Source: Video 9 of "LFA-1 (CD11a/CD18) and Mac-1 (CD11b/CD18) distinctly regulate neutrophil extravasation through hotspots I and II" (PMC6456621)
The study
The authors use two-photon microscopy in living, anaesthetised mice to film neutrophils leaving blood vessels of the exposed cremaster muscle, and ask what the integrins LFA-1 (CD11a/CD18) and Mac-1 (CD11b/CD18) do in the process.

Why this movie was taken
It follows the two Mac-1 subunits in a neutrophil during transendothelial migration. The mouse is a Mac-1 FRET knock-in (CD11b-mYFP/CD18-mCFP); the vessel was stimulated with the bacterial peptide fMLP. Two panels, which appear to show the same field: left, cyan, CD18-mCFP; right, yellow, CD11b-mYFP. Red in both is the endothelial cell border, stained with Alexa 594 anti-CD31 antibody. Overlap with red can shift the colours towards white (left) or orange (right). The CFP/YFP ratio is not shown as a separate panel. Two-dimensional imaging; the printed clock runs from 0 to 294 s, about 1 s per frame. Scale bar 10 µm. The vessel lumen and the tissue side are not labelled in the frames.

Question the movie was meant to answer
How are the two subunits of Mac-1 distributed over a neutrophil as it crosses the endothelial cell layer, and does this change with time?

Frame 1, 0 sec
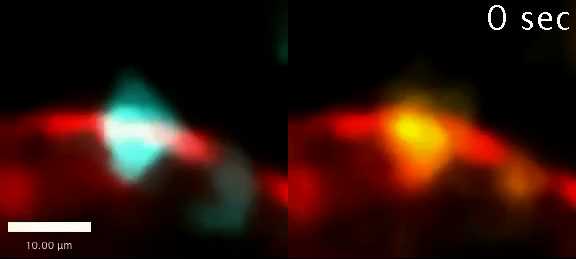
A neutrophil is already lodged in the wall of a venule in the living cremaster muscle. Neutrophils normally arrest on endothelium, crawl to an exit site and squeeze through, using β2 integrins to grip ligands such as ICAM-1. Here fMLP, which neutrophils sense through formyl peptide receptors, supplies the stimulus. Mac-1 pairs CD11b (mYFP) with CD18 (mCFP). CD18 also pairs with CD11a to make LFA-1, so mCFP alone does not identify Mac-1. In other work, activation separates the two integrin tails and lowers FRET, which raises donor relative to acceptor emission. The movie asks where each subunit sits as the cell crosses.

At time zero the cell straddles the CD31-stained endothelial border, with a tapered part on either side, so crossing is under way. The CD31-poor side is probably tissue and the side with diffuse CD31 signal probably lumen or wall seen obliquely, but neither is labelled. CD11b is strongest at the border and on the diffuse-CD31 side, and faint in the opposite protrusion, where CD18 is clearer. That mismatch could reflect CD18 in LFA-1, lower FRET, or unequal detection. A second, dimmer neutrophil probably lies along the wall nearby.

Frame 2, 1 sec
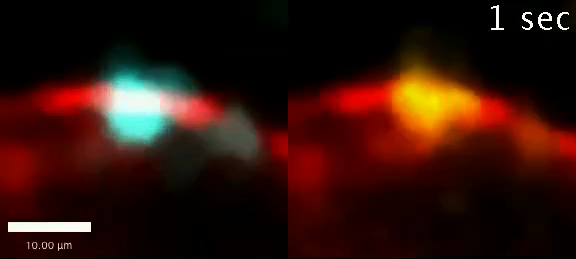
The neutrophil stays lodged across the endothelial layer, and this second shows no measurable progress through it. The CD31 border, the crossing cell and the dimmer neighbour all shifted about 2–3 µm in the same direction, so tissue movement, probably breathing, pulse or muscle twitch, carried them together. Neutrophils typically crawl at around 0.1–0.3 µm per second, so the blunter part on the diffuse-CD31 side and the now two-lobed CD18 protrusion opposite are probably mostly a slightly different optical slice through the same cell, with perhaps some real membrane ruffling.

CD11b remains brightest where the cell meets the border and now extends further along it, although overlap with CD31 makes its edge hard to place. CD18 again shows the opposite protrusions more clearly than CD11b. The mismatch therefore survives the shift, but its cause is still open: LFA-1, lower FRET and unequal detection all remain possible. One second is too short to claim redistribution.

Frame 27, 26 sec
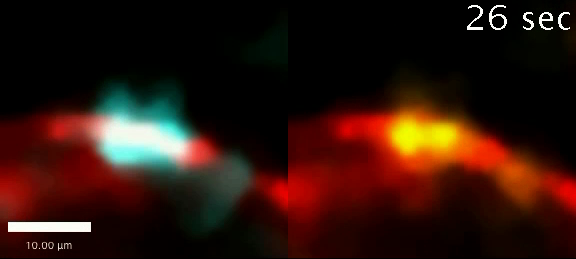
The neutrophil keeps its place in the endothelial layer but lengthens along it toward its neighbour. Its CD18-positive body grows by about 2 µm at that end while the other end stays put, and at about 0.1 µm per second this fits actomyosin-driven spreading. The part on the diffuse-CD31 side shortens by less than 1 µm and about two-fifths of the body still lies there, so net crossing is not shown. The opposite protrusion varies between one lobe and two without steady growth.

CD11b moves with the advancing end. Its brightest part travels 2–3 µm toward the neighbour between about 5 and 26 seconds, while a second patch stays near the starting end, giving two foci about 4 µm apart. Single frames flicker, but this drift is steady while the wall jumps back and forth, so it is probably real movement of Mac-1 or of the membrane carrying it. The foci could be two contacts with the endothelium or two sides of a ring cut in section. CD18 seems to reach further on both sides, but it saturates over the body, which exaggerates the difference.

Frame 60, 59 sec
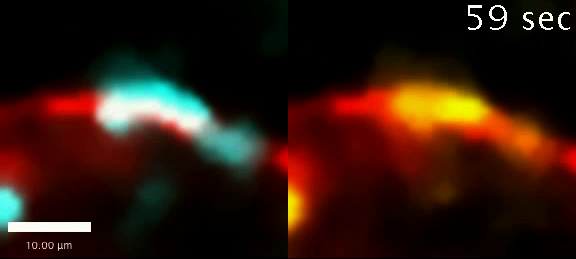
The neutrophil moves more of its body through the endothelium. The share of its CD18-positive area on the diffuse-CD31 side falls from about 42% to 25–30%, and its depth there from 3.5 to under 3 µm, while the CD31-poor side thickens. Its neighbour-facing end also advances by about 1.5 µm, so the cell spreads along the far face as it crosses. The change builds over tens of seconds, so it outlasts the tissue lurch near 54 seconds that briefly shows a larger body.

Other labelled cells, probably leukocytes, appear and vanish within seconds on the diffuse-CD31 side, as passing cells would in a lumen; this strengthens that assignment, although focus shifts could also reveal them. The neighbour now abuts the crossing cell.

CD11b forms two foci in most frames. One stays near the original end, while the other keeps pace with the advancing end, so their spacing widens from about 4 to 6 µm. They sometimes merge into a band for a second or two. Mac-1 is therefore probably held at two places, a fixed contact and an advancing one, although thicker membrane at the two ends of a stretching cell would look similar.

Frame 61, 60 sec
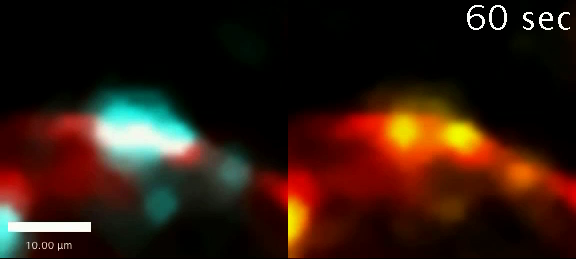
The neutrophil is still held at the endothelial border, and this second adds little real progress. The CD31 line, the crossing cell and its neighbours all shift about 2–3 µm toward the diffuse-CD31 side, so the tissue moved again. The CD18-rich body now looks shorter and thicker, and a gap has reopened beside the neighbour. Both changes are too fast for crawling and probably reflect a different slice, so the earlier abutment need not have been lasting contact.

CD11b again resolves into two foci, about 7 µm apart along the border, where a nearly continuous band lay a second ago. CD18 remains strong between them. The foci keep roughly their earlier spacing, which suggests a persistent structure sampled at different depths rather than Mac-1 clustering within a second. A Mac-1-rich ring around the crossing site would fit, but so would two separate adhesion patches. The dim CD11b in the outer protrusion persists, with LFA-1, lower FRET and unequal detection still unresolved.

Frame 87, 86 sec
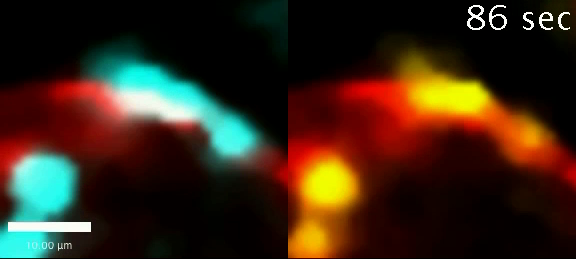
The neutrophil draws in most of what remained on the diffuse-CD31 side and flattens along the outer face of the endothelium. The share of its CD18 area there falls from about 25% to 10% and its depth from above 2 to about 1.5 µm. The decline is gradual and is seen with the wall in its resting position, so it supports transfer toward tissue, although a slow change of slice could add to it.

CD11b also changes its distribution. Two foci about 6 µm apart persist until about 74 seconds. Then the one at the end away from the neighbour fades, and CD11b gathers into a patch centred on the neighbour-facing half of the body. It shifts further that way than the CD18 outline does, so more than the outline has changed: Mac-1 may be concentrating at the advancing end, or that end may be thickening. The outer protrusion is dim but does contain CD11b.

A rounded cell on the presumed lumen side, revealed largely by tissue movement, shows both subunits strongly throughout, so strong CD11b does not require crossing. The neighbour's bridge to the crossing cell comes and goes, leaving contact unproven.

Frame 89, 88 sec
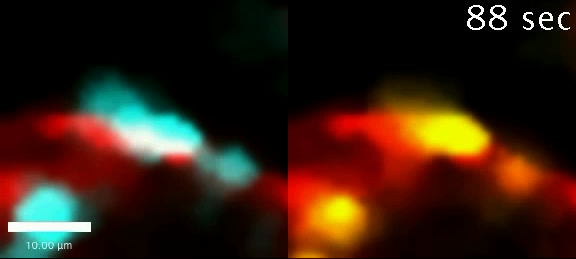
The neutrophil stays at its crossing site, and these two seconds show no clear further progress. The CD31 border, the crossing cell, its neighbour and the rounded cell all move about 3–4 µm toward the presumed lumen, mostly in the first second, so the tissue moved again. The neighbour dims and its bridge thins to a faint strand, again more likely a changed slice than broken contact.

CD11b's band becomes a thicker patch about 8 µm long, strongest at the neighbour-facing end. CD18 overlaps it but also fills the protrusion at the other end, where CD11b remains faint. The bias toward the border therefore survives another shift, but the patch's new shape is too quick to count as Mac-1 clustering.

The rounded cell now weakens its use as a comparison: its bright CD11b shrinks to an off-centre core while CD18 still fills the disc. Focus and unequal detection can probably create some of the mismatch without any crossing.

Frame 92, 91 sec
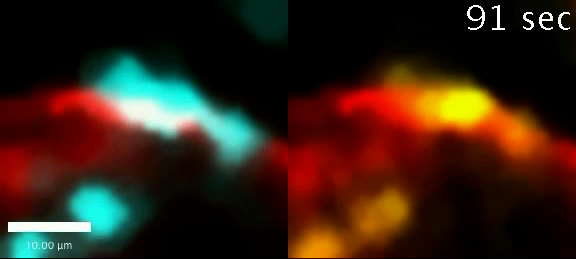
The crossing neutrophil holds its place along the outer face of the endothelium, with no clear further transfer. Its CD18 still drapes over the CD31 line, and only a nub about 1 µm deep shows on the presumed lumen side. That nub could be the last of the rear in the gap or blur from the body. Between 90 and 91 seconds the wall and crossing cell jump 2–3 µm together, again from tissue motion.

The rounded cell does something different: it travels about 5 µm relative to the wall in three seconds, in similar steps each second, including while the wall is nearly still. At over 1 µm per second it is too fast for crawling, so it is probably rolling slowly or drifting, which supports calling that side lumen.

CD11b in the crossing cell contracts from a long band to a patch about 6 µm long near the neighbour, while CD18 in the outer protrusion brightens. But the rounded cell's CD11b also dims as its CD18 stays strong, so focus or detection could explain both.

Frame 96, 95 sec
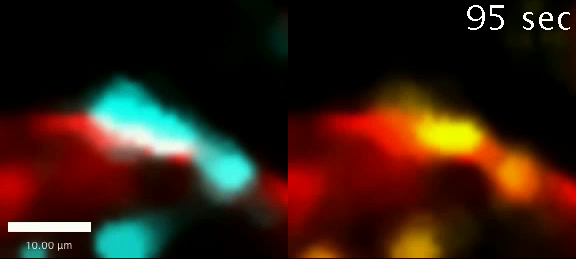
The crossing neutrophil stays flattened along the outer face of the endothelium and shows no clear further transfer. Its CD18 forms a slab over the CD31 line, with only a faint rim on the presumed lumen side. The wall and cell shift together between 91 and 92 seconds and lurch back and forth around 94, so tissue motion dominates again.

CD11b returns to a border patch about 7–8 µm long. At 94 seconds, however, it also reaches well into the outer protrusion, then fades there by 95. Mac-1 is therefore present in that part too, and its apparent exclusion probably depends partly on the slice.

The neighbour gives a useful check: its CD18 nearly vanishes at 92 seconds while its CD11b stays clear, the reverse of the usual mismatch, and both are bright at 94. Unequal sampling or detection explains this more easily than FRET or subunit movement.

The rounded cell keeps advancing along the wall, but more slowly, roughly 3–4 µm relative to it in four seconds, still probably rolling or drifting.

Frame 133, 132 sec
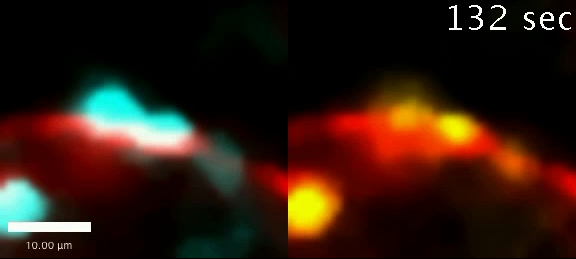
The crossing neutrophil loses its last rim on the presumed lumen side and now lies along the outer face of the endothelium. That rim is less than 1 µm deep at 95 seconds and is essentially gone from about 100 seconds, so transfer looks complete in this plane, although some of the cell could remain in the wall above or below it. The cell stays about 12 µm long and does not leave. In other work, neutrophils crawl on pericytes in this space before exiting the wall through gaps between them (PMC6303217); this cell may be in that phase, but neither layer is labelled.

CD11b has left the CD31 line with the body: its bright part now lies about 1.5–2 µm to the tissue side. A patch at the neighbour-facing end dominates until about 114 seconds. Then a second focus builds at the other end, about 6 µm away, and both are present in most frames to 132 seconds. They match two humps in CD18, so Mac-1 may be regathering at a second contact, or the cell may be bulging there.

The neighbour still flickers. A very bright cell passes it on the lumen side at 109–111 seconds, and a rounded cell entering later shows both subunits bright without crossing.

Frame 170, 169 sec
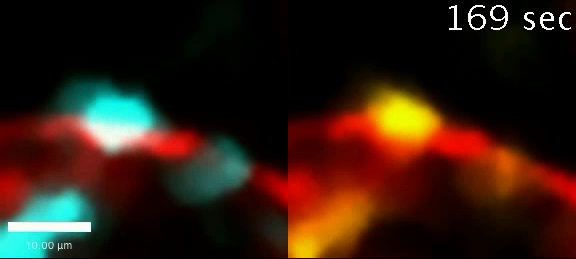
The neutrophil draws in its neighbour-facing end along the outer face of the endothelium. Between about 140 and 160 seconds that end withdraws by some 4 µm relative to the wall, baring the CD31 line, while a dim lobe grows from the other end into the tissue. At about 0.2 µm per second this fits actomyosin-driven retraction behind a slowly advancing front. The opposite body edge moves less than 1 µm, so the cell shortens more than it travels.

A white-looking wedge forms where CD18 overlaps the CD31 line, but almost no CD18 lies beyond the line. The wall dips slightly there, so the wedge does not show that the rear has returned to the lumen.

CD11b changes just as clearly. Its neighbour-facing focus disappears at about 146–150 seconds as that end retracts, and the focus at the other end becomes one compact patch near the middle of the shortened body, about 2 µm to the tissue side of CD31. Mac-1 is probably gathered with the retracting body, though loss of that adhesion could also be what let the end go.

The rounded luminal cell slows to crawling speed and then appears elongated, through spreading or overlap with a second cell. Its CD11b dims beside strong CD18, keeping detection effects in play.

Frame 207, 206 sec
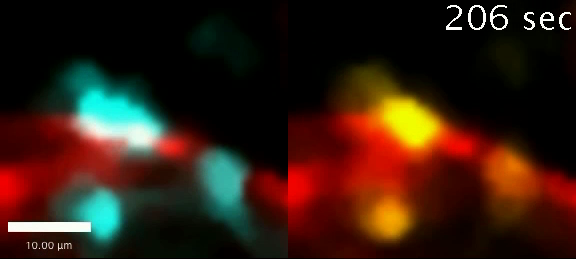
The crossing neutrophil stays put on the outer face of the endothelium, and this is its quietest stretch so far. Both ends of its CD18-rich body keep their places along the wall to within about 1 µm, so it neither crawls on nor clearly spreads back over the bared CD31 line. The outer lobe brightens over the interval, flickering from frame to frame, as a protrusion growing into tissue would. A shallow rim of CD18, under 1 µm deep, becomes visible on the luminal side of the CD31 line, too little to separate a slight sagging of the cell from blur or a small bend in the wall.

CD11b remains one compact patch about 6–7 µm long, centred about 2 µm to the tissue side of CD31 and near the middle of the CD18 body. After the earlier shifts, Mac-1 now holds a stable pattern while the cell itself is still. The lobe carries dim CD11b, so it is not excluded.

The elongated luminal shape leaves a separate round cell by 194 seconds, favouring overlap of cells over spreading. That cell advances along the wall at roughly 0.1 µm per second, as in intraluminal crawling. The neighbour sits in a CD31 gap with a tail toward the lumen; crossing there is unproven.

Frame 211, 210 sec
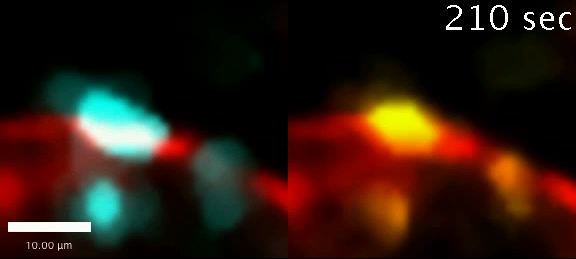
The crossing neutrophil holds its exit site, with no clear advance or withdrawal in these four seconds. Its CD18-rich body stays about 10–11 µm long. By 210 seconds its overlap with the CD31 line looks broader, but most of that appears in the last second as the wall shifts again, so a changed slice explains it better than the cell slipping back into the gap. The outer lobe only flickers.

CD11b still concentrates along the border. However, its patch now reaches the outer-lobe end of bright CD18, where it fell about 2 µm short at 206 seconds, and instead stops about 2 µm short at the neighbour-facing end. The gap closes mainly in one second, so the earlier shortfall was probably not a stable CD11b-poor zone.

The neighbour shows a compact bright CD11b focus near the wall at 209 seconds that fades by 210, while the luminal round cell's CD11b also dims. With cells off the crossing site flickering too, sampling remains likelier than Mac-1 redistribution.

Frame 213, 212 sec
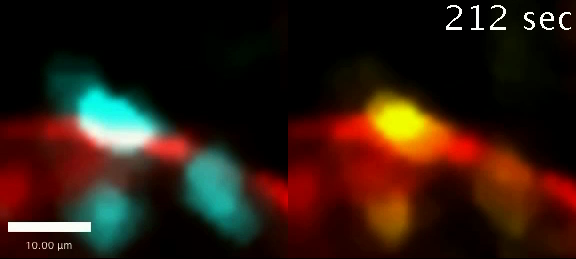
The crossing neutrophil keeps its place on the outer face of the endothelium, with no clear further transfer. The wall moves about 3 µm toward the tissue side at 211 seconds and springs back by 212, carrying the cell with it. The broad overlap seen at 210 seconds thins to a shallow rim on the presumed lumen side, supporting the view that it came from a changed slice rather than slipping back. The CD18-rich body now tapers toward the neighbour.

CD11b shrinks from a patch about 8 µm long to a bright core of about 6 µm, with a dimmer tail along the border toward the neighbour. The core lies in the body on the tissue side, so strong CD11b is not limited to the CD31 line. CD18 extends beyond it into the outer lobe.

The neighbour's CD18 brightens along some 10 µm while its CD11b becomes dim and diffuse. Activation-linked FRET loss could do this, but similar reversals in this cell make unequal sampling likelier.

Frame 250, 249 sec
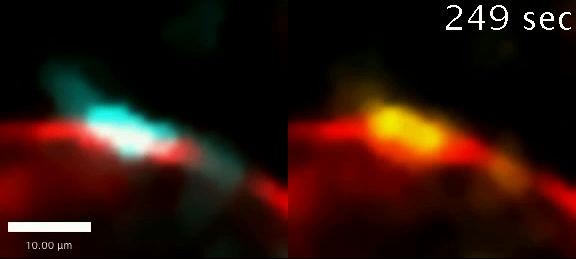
The crossing neutrophil begins to move back toward the neighbour and toward the CD31 line. Its neighbour-facing end regains about 1 µm along the wall, its bright body thins from roughly 5 to 4.5 µm, and the body's centre sinks by nearly 1 µm toward the lumen. CD18 on the presumed lumen side deepens from about 1 to nearly 2 µm. The neighbour keeps its place against the wall meanwhile, so a focus drift shared by the whole field is unlikely. The cell may be slipping partly back into the gap or re-extending its rear, though a local change of slice or wall bending could add to it. The outer lobe persists and narrows to a slender protrusion by 249 seconds.

CD11b starts a new shift. Its compact patch holds until about 235 seconds, then lengthens along the border, and its peak moves about 3 µm toward the neighbour by 249. CD18 shifts the same way but less, so Mac-1 is probably carried mainly by the reshaping cell. The dim protrusion still contains some CD11b.

The neighbour's luminal tail fades and its wall-end body dims into a streak, by drawing in its rear or leaving focus. A very bright cell passes on the luminal side at about 235–237 seconds, probably in flow.

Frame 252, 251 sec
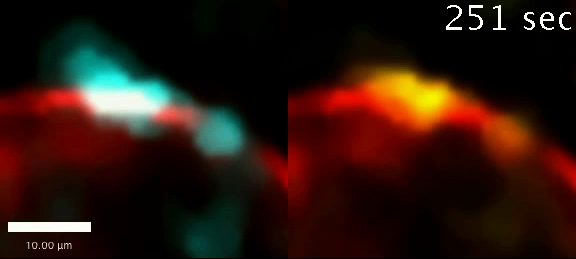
The crossing neutrophil stays anchored at its exit site, with no clear further transfer. The wall moves about 4 µm toward the tissue side, almost all in the last second. The outer protrusion had already broadened and brightened in CD18 a second earlier, with the wall nearly still. One second is very short for a protrusion to swell, so the slender shape at 249 seconds was probably partly a thin slice through a broader lobe.

CD11b changes from an even band to one peaking toward the neighbour at both 250 and 251 seconds. One second alone would be flicker, but the peak lies where the preceding ten seconds of drift were taking it, so it probably continues that shift. CD18 stays bright along the body and extends into the lobe, where CD11b is faint.

The neighbour returns as a round body about 5–6 µm across in the CD31 gap, with both subunits visible, so its earlier fading was probably loss of focus rather than departure. Another cell appears on the luminal side with clear CD18 but barely visible CD11b, again showing that this mismatch need not reflect crossing.

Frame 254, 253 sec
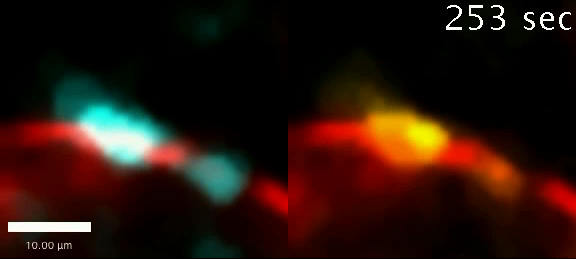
The crossing neutrophil stays anchored at its exit site and probably spans the endothelial layer rather than lying wholly on its outer face. By 253 seconds its body fills the space along the CD31 line and bulges some 2 µm to the luminal side. The wall moves nearly 4 µm toward the lumen in the first second and then almost stops. The bulge fills out in the second one, which is too fast for cell movement, so a different slice probably reveals a part already lying at the luminal side. That fits the slow deepening of CD18 there over the previous half-minute, although it cannot show whether the part moved back or had stayed in the wall out of plane.

CD11b forms two foci about 5 µm apart at 252 seconds, then one bright focus toward the neighbour-facing end within a broader, dimmer patch that includes the bulge. The bright part stays where the preceding drift had brought it. CD18 stays more even and the outer lobe dims, with a CD11b haze.

The neighbour's CD11b is now limited to its wall end while CD18 fills its body; a second earlier, dim CD11b also spread on the luminal side, so sampling still matters.

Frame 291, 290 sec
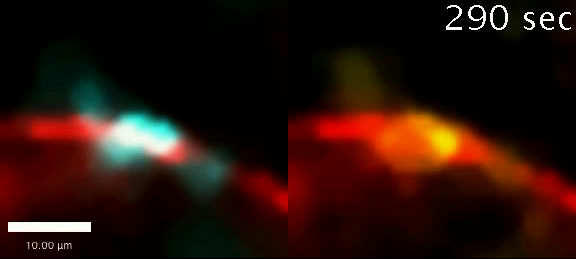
The crossing neutrophil stretches between the wall and the tissue. Its outer lobe reaches further from the neighbour into the tissue, varying in brightness but joined to the body by CD18 in many frames. The body at the border shrinks, and its bright neighbour-facing end slides about 2 µm further toward the neighbour. CD18 on the presumed lumen side rises gradually from under a fifth to about a third of the body's area. In other work, the front of an extravasating neutrophil can move into tissue while its rear stays trapped at the wall and the cell elongates (PMC10431918); this cell may be doing so. Partial return toward the lumen, two overlapping cells or a local change of slice are also possible.

CD11b shows two foci about 5 µm apart until about 280 seconds. The one nearer the lobe then fades, and the neighbour-facing focus persists, moving about 2 µm with its end of the cell. Mac-1 therefore becomes concentrated at what is probably the held rear. CD18, no longer saturated throughout, is often brightest there too, so both subunits gather and a thicker fold of membrane could explain it. The lobe holds dim CD11b. The neighbour still flickers in its CD31 gap.

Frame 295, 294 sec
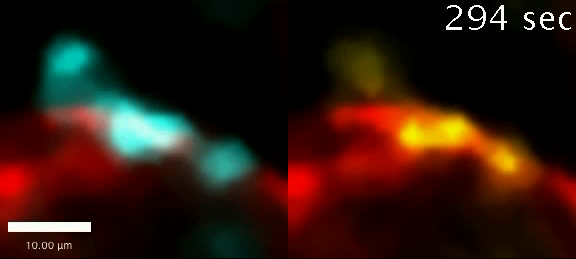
The crossing neutrophil ends the movie stretched across its exit site, with its rear probably still held at the wall. CD18 remains on both sides of the CD31 border in all five seconds, with a luminal bulge of varying depth, so exit is not complete. The outer lobe alternates between faint and broad, then brightens at 294 seconds with a CD18 bridge to the body. The bridge favours one cell with a large leading part in the tissue, although the lobe is big enough to be an overlapping second neutrophil.

CD11b holds its neighbour-facing focus until 293 seconds, then shows two foci about 5 µm apart. The CD31 line also breaks up then, so a new slice explains this better than sudden clustering. The neighbour's CD11b flickers too.

Over the whole movie CD11b does change place, but over tens of seconds: toward the neighbour-facing end by 90–115 seconds, back to one central patch from 150 to about 235, then toward the neighbour again. Each shift goes with a change in the cell's shape, and from about 100 to 240 seconds the bright CD11b travels with the body off the CD31 line. Mac-1 thus follows the extending or held end rather than the border itself. Without a ratio, activation cannot be read.

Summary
A neutrophil leaving a venule must grip the endothelium, push its front through and pull its rear after it, using β2 integrins and actomyosin. Here one neutrophil already straddles the CD31 border at 0 s, so entry into the wall was not filmed. From about 30 to 100 s the share of its CD18 area on the presumed lumen side falls from about 40% to almost none, and it lies flattened along the outer face. From 140 to 160 s its neighbour-facing end withdraws by about 4 µm, and the cell then stays still until about 210 s. After that the body slowly moves back toward the CD31 line and the neighbour, so that by 290 s about 30% of its area again lies on the lumen side, while an outer lobe reaches into the tissue. The cell has probably stretched between a front in the tissue and a rear held at the wall, though partial return, overlap of two cells or a local change of slice is possible. CD11b moves along the cell with these shape changes. Tissue motion explains many second-to-second changes, but not these slower ones.

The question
Largely answered for position, not for activation. Both subunits occupy the whole crossing cell and their centres move together, but CD11b shifts more. It forms two foci about 6 µm apart (30–74 s), gathers toward the neighbour-facing end (75–115 s), forms two foci again (115–145 s), then one central patch (150–235 s), and moves toward the neighbour again to 293 s. So the distribution does change with time, over tens of seconds and reversibly, following extension, retraction and stretching. CD11b is not fixed at the border: from about 100 to 240 s its bright part lies 1.5–2 µm to the tissue side, with the body. CD18's wider reach is mostly because its signal saturates in the body. Where neither saturates, the outer lobe is only modestly richer in CD18 relative to CD11b than the luminal margin, and this changes little with time; LFA-1, lower FRET or unequal detection could explain it. Activation cannot be read without a ratio.

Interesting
1. CD18 almost disappears from the luminal side between about 100 and 155 s, then slowly returns while the neighbour keeps its place. In other work transit through a junction takes about 6 minutes, and neutrophils can reverse back into the lumen (PMC6303217); the rear may also stay trapped at the wall (PMC10431918). Fairly sure of the shift in this plane, unsure of cause. Test with fast volumetric imaging and labelled basement membrane and pericytes.

2. CD11b ends concentrated at the neighbour-facing end, probably the held rear, while the lobe extends the other way. In other work CD11b gathers at the rear of migrating neutrophils (PMC10431918). Mac-1 may hold the rear, or thicker membrane may collect there. Moderately sure of the position, unsure of the role. Test by labelling CD11a and CD11b together with a uniform membrane marker, with unsaturated detection, and by blocking CD11b late in crossing.

3. A second neutrophil occupies a CD31 gap about 10 µm away throughout, though it flickers. The wall may have a local exit hotspot, or one cell may ease the next one's passage. Fairly sure of proximity, unsure of crossing or cooperation. Test by mapping many exits against ICAM-1, junctions and pericyte gaps, compared with random placement.

